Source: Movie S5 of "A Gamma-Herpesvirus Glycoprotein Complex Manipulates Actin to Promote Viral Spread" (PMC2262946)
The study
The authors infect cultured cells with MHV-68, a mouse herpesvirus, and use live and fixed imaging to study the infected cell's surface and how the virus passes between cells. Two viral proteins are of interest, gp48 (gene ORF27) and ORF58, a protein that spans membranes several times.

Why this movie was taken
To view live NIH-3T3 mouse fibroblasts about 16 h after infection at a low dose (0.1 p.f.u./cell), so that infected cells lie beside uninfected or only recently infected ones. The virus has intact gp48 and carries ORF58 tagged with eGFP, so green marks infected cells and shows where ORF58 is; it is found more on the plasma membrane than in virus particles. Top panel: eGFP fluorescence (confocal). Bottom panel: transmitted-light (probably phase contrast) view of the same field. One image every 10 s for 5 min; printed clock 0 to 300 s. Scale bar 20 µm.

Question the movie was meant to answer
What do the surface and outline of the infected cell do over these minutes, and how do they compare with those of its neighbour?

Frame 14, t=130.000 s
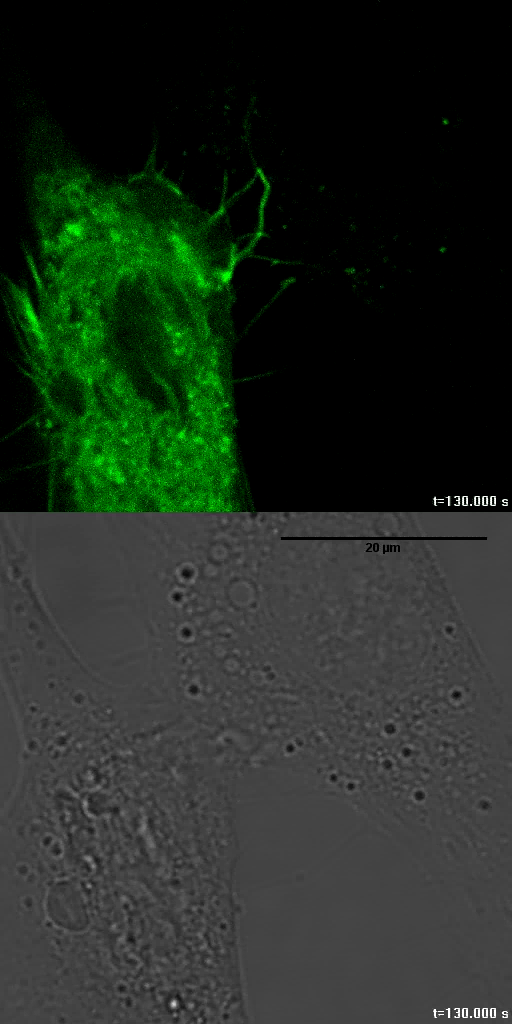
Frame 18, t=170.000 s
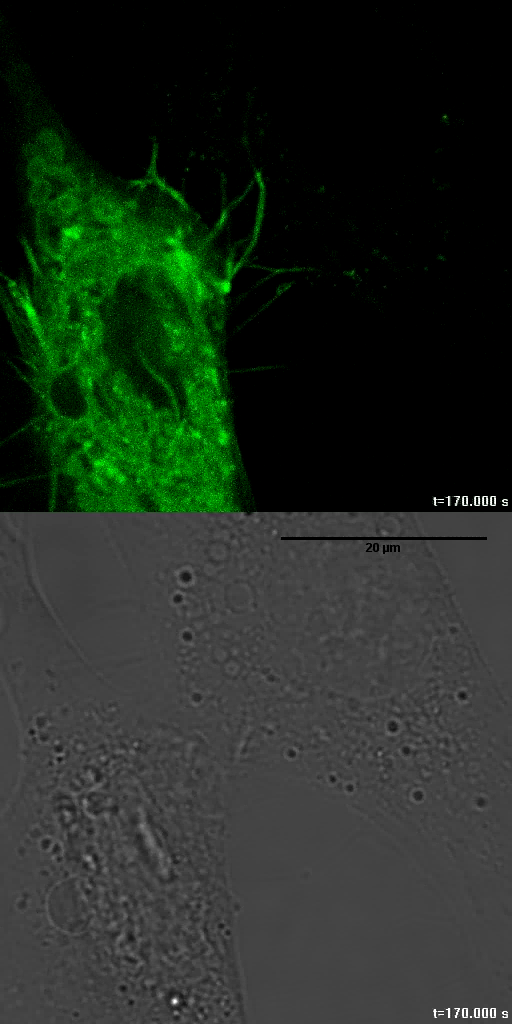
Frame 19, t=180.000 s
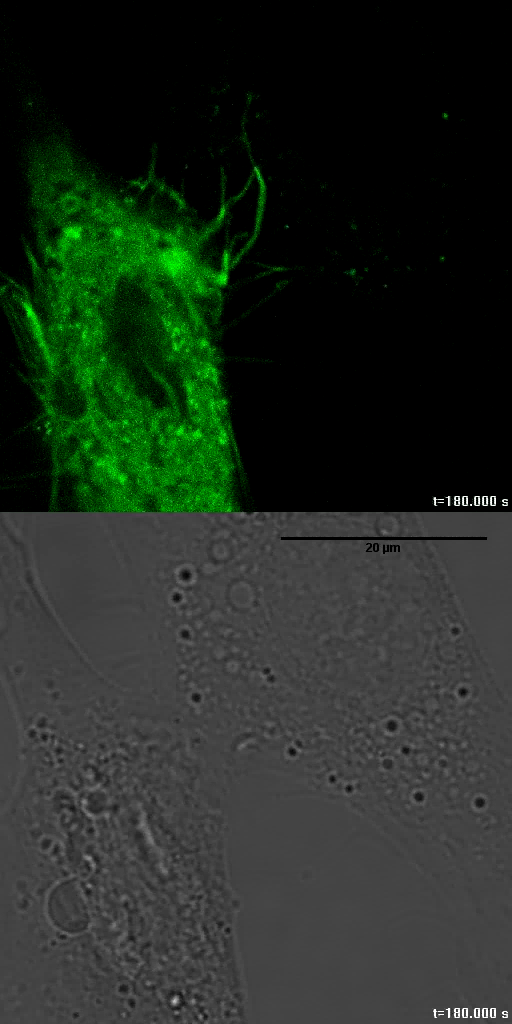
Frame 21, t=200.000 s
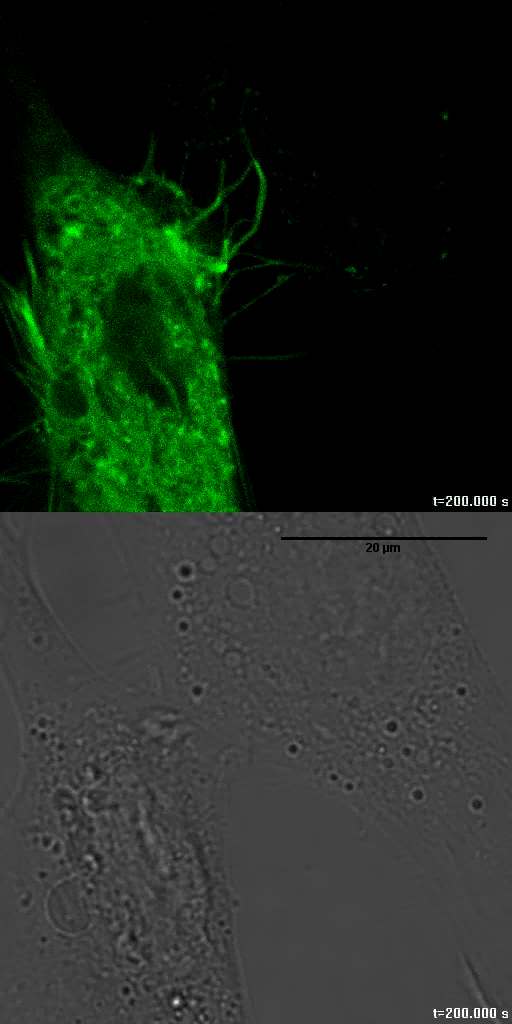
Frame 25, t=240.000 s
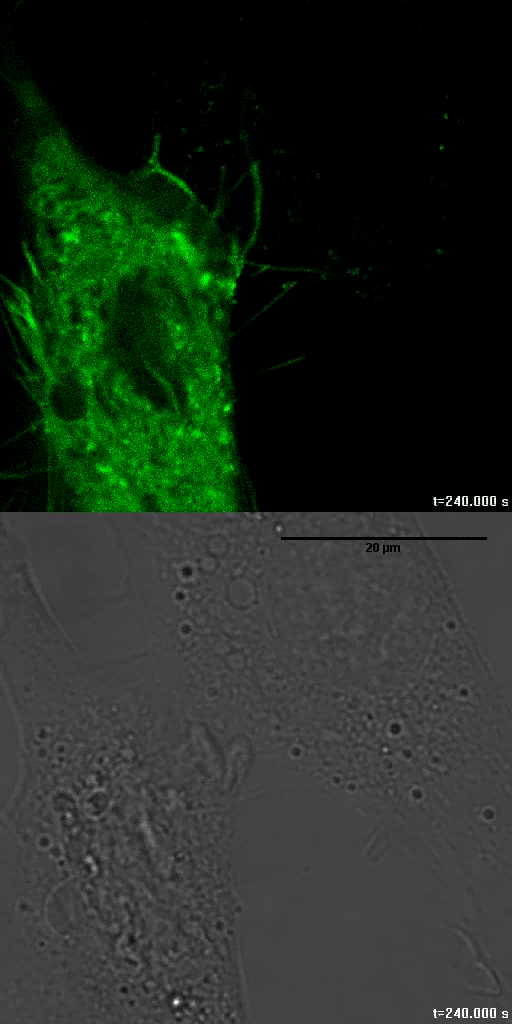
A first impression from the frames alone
Ruffle-like folds seem to travel sideways along the infected cell's margin toward the neighbour, and this recurs. Seen: from 190-200 s a transmitted-light fold stands on the upper margin. At 210, 220, 230 and 240-250 s, folds lie successively nearer the contact, roughly 6 µm along in about 50 s. An earlier set goes from the upper margin at 110-120 s to the contact by 130-150 s. A new fold is starting on the upper margin at 180-190 s as a curved fold shows by the contact. The notes treated these as separate ruffles that bend and vanish. Established: lateral actin waves and travelling ruffles occur in other cells. Inference: one laterally moving zone of actin assembly, restarting about every 80-100 s, could spread the shoulder and flank in turn, so the 90 s cycle might be the passage of a wave and not contraction of the whole cortex. It could also sweep membrane toward the neighbour.

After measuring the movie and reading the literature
Edge folds rise as an infected cell pulses
In one mouse fibroblast infected with a mouse herpesvirus, the measured edge drew back and spread together about every 90 seconds and folds rose on its upper edge just after each of four retractions, while the sideways travel of folds toward the neighbour was seen at most once and is not statistically secure.

The first reader saw folds moving sideways along an infected fibroblast's upper edge toward its neighbour, twice, and proposed one restarting actin wave that spreads shoulder and flank in turn.

What speaks against it comes first. Only one of the two runs is possible, in one cell, and it is not secure: with a null that keeps time correlation, p = 0.08. A weaker frame-shuffle null had been passed. In that run, 180-250 s, the fold signal shifts from 4.5 to about 12 µm along the margin and the fold turns upright. But it drifts, then jumps 4.3 µm in one interval, so two folds may have been joined by eye. In the other run, two folds are already present at 110 s and the upper one stays; just before, folds move the opposite way.

The wave also requires the edge to advance in order. In all 5 measured zones, maximal retraction falls within 20 s in each of 4 cycles, correlations peak at zero lag (0.88, 0.90) and peak times show no simple order. The test can see waves: simulated ones from 0.06 to 1 µm/s gave clearly ordered peak times. A spread of 2 µm/s or faster remains possible, and one flank zone lags by 4-10 s. The reader's own refuting condition, no lag along the margin, is met at this resolution.

What recurs is fold rise, not travel. Upper-margin fold signal peaks at 30, 110, 200 and 290 s, within 10 s after the four upper-edge retractions at 30, 100, 190 and 280 s; the last is weak. Part of this may be the outline moving through a fixed band.

A global focus wobble is unlikely: far neighbour and distal frond carry little power near 90 s, the infected flank 0.66, though brief focus changes occur near frames 19 and 27.

Seen: a near-synchronous pulse and ruffles timed to it in one cell. Untested: actin, contraction, dependence on virus or gp48, and any sweeping of membrane toward the neighbour.

The authors already call this membrane 'highly mobile, even pulsatile'. Fig 3F shows only the first and last frame; Figs 4, 5 and 7 show fronds, in stills or fixed cells. None of five other movies shows the behaviour; the two measured lack a 90-s pulse. Uninfected 3T3 cells have laterally travelling ruffles at 0.21 µm/s and periodic ones recovering within about a minute. This is a small new case of a known kind.

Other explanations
1) A restarting lateral wave that spreads shoulder and flank in turn (first reader): about 0.07. For: the 180-250 s track; fold energy peaking earlier on the upper margin (25 s) than on the flank (69 s). Against: no progressive edge lag although the same test finds simulated waves up to 1 µm/s; two folds at once at 110 s; backward motion at 70-110 s; shoulder fold energy does not cycle (r2 0.09). Flank energy includes the moving outline, so its phase is not independent. 
2) For the second run only: separate short-lived ruffles giving apparent motion, about 0.45, against one ruffle truly gliding, about 0.5. For separate ruffles: the 220-230 s jump, coexisting ridges, p = 0.08. For gliding: continuous drift 190-220 s and change of tilt. 
3) Focus or stage oscillation: about 0.08. For: brief focus changes near frames 19 and 27, and a bare-area component correlated at -0.5. Against: far-neighbour components 0.04-0.18 and distal frond 0.08 of power near 90 s, infected flank 0.66. 
4) Repeated or spliced frames: excluded, frame differences steady at 2.8-3.4 grey levels.

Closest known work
Nearest opened: PMC4289068 (passages). Circular dorsal ruffles on NIH 3T3 X2 fibroblasts travel laterally between nucleus and edge (0.21 µm/s in one example), split into arcs, and in confined areas reappear periodically at one place with recovery as short as one minute. Same: 3T3 lineage, label-free folds, similar timing, speed within about twofold. Differs: uninfected, dorsal rings. Left as new: only the pairing of marginal folds with a near-synchronous edge retraction in one infected cell. 
PMC3080874 (opened by passages): membrane waves in mouse embryo fibroblasts; cites 'Lateral membrane waves constitute a universal dynamic pattern of motile cells' (not opened). 
PMC7380942 (opened, little found): Rac1/RhoA oscillations drive protrusion and retraction. 
PMC2581916 (abstract only): late fibroblast spreading has periodic contractions. 
PMC5481797, PMC3305346 (abstracts only): travelling ruffles; curvature waves. 
Searches joining herpesvirus with ruffles or waves found nothing on point.

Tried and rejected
My first test of the second run used a frame-shuffle null, which ignores time correlation; the block-shift null weakened the claim to p = 0.08. Outside that run the best forward window before frame 18 scores 1.42 and backward 1.12, so no second run stands out. Raw ridge kymograph dominated by fixed vesicles; time median subtracted. Whole-movie space-time correlation shows only weak forward bias (0.12-0.18). Bands 4-6 µm inside the cell drift backward, a band 2 µm inside shares the forward drift in frames 19-27. Neighbour image drift up to about 5 px in y, under 1.5 px in x, too small for a 40-px shift. Droplet tracking as a focus gauge was unreliable because trackers hopped. Green intensity gave inconsistent lags. One script stopped on a print error after its main output; the remaining part was rerun.

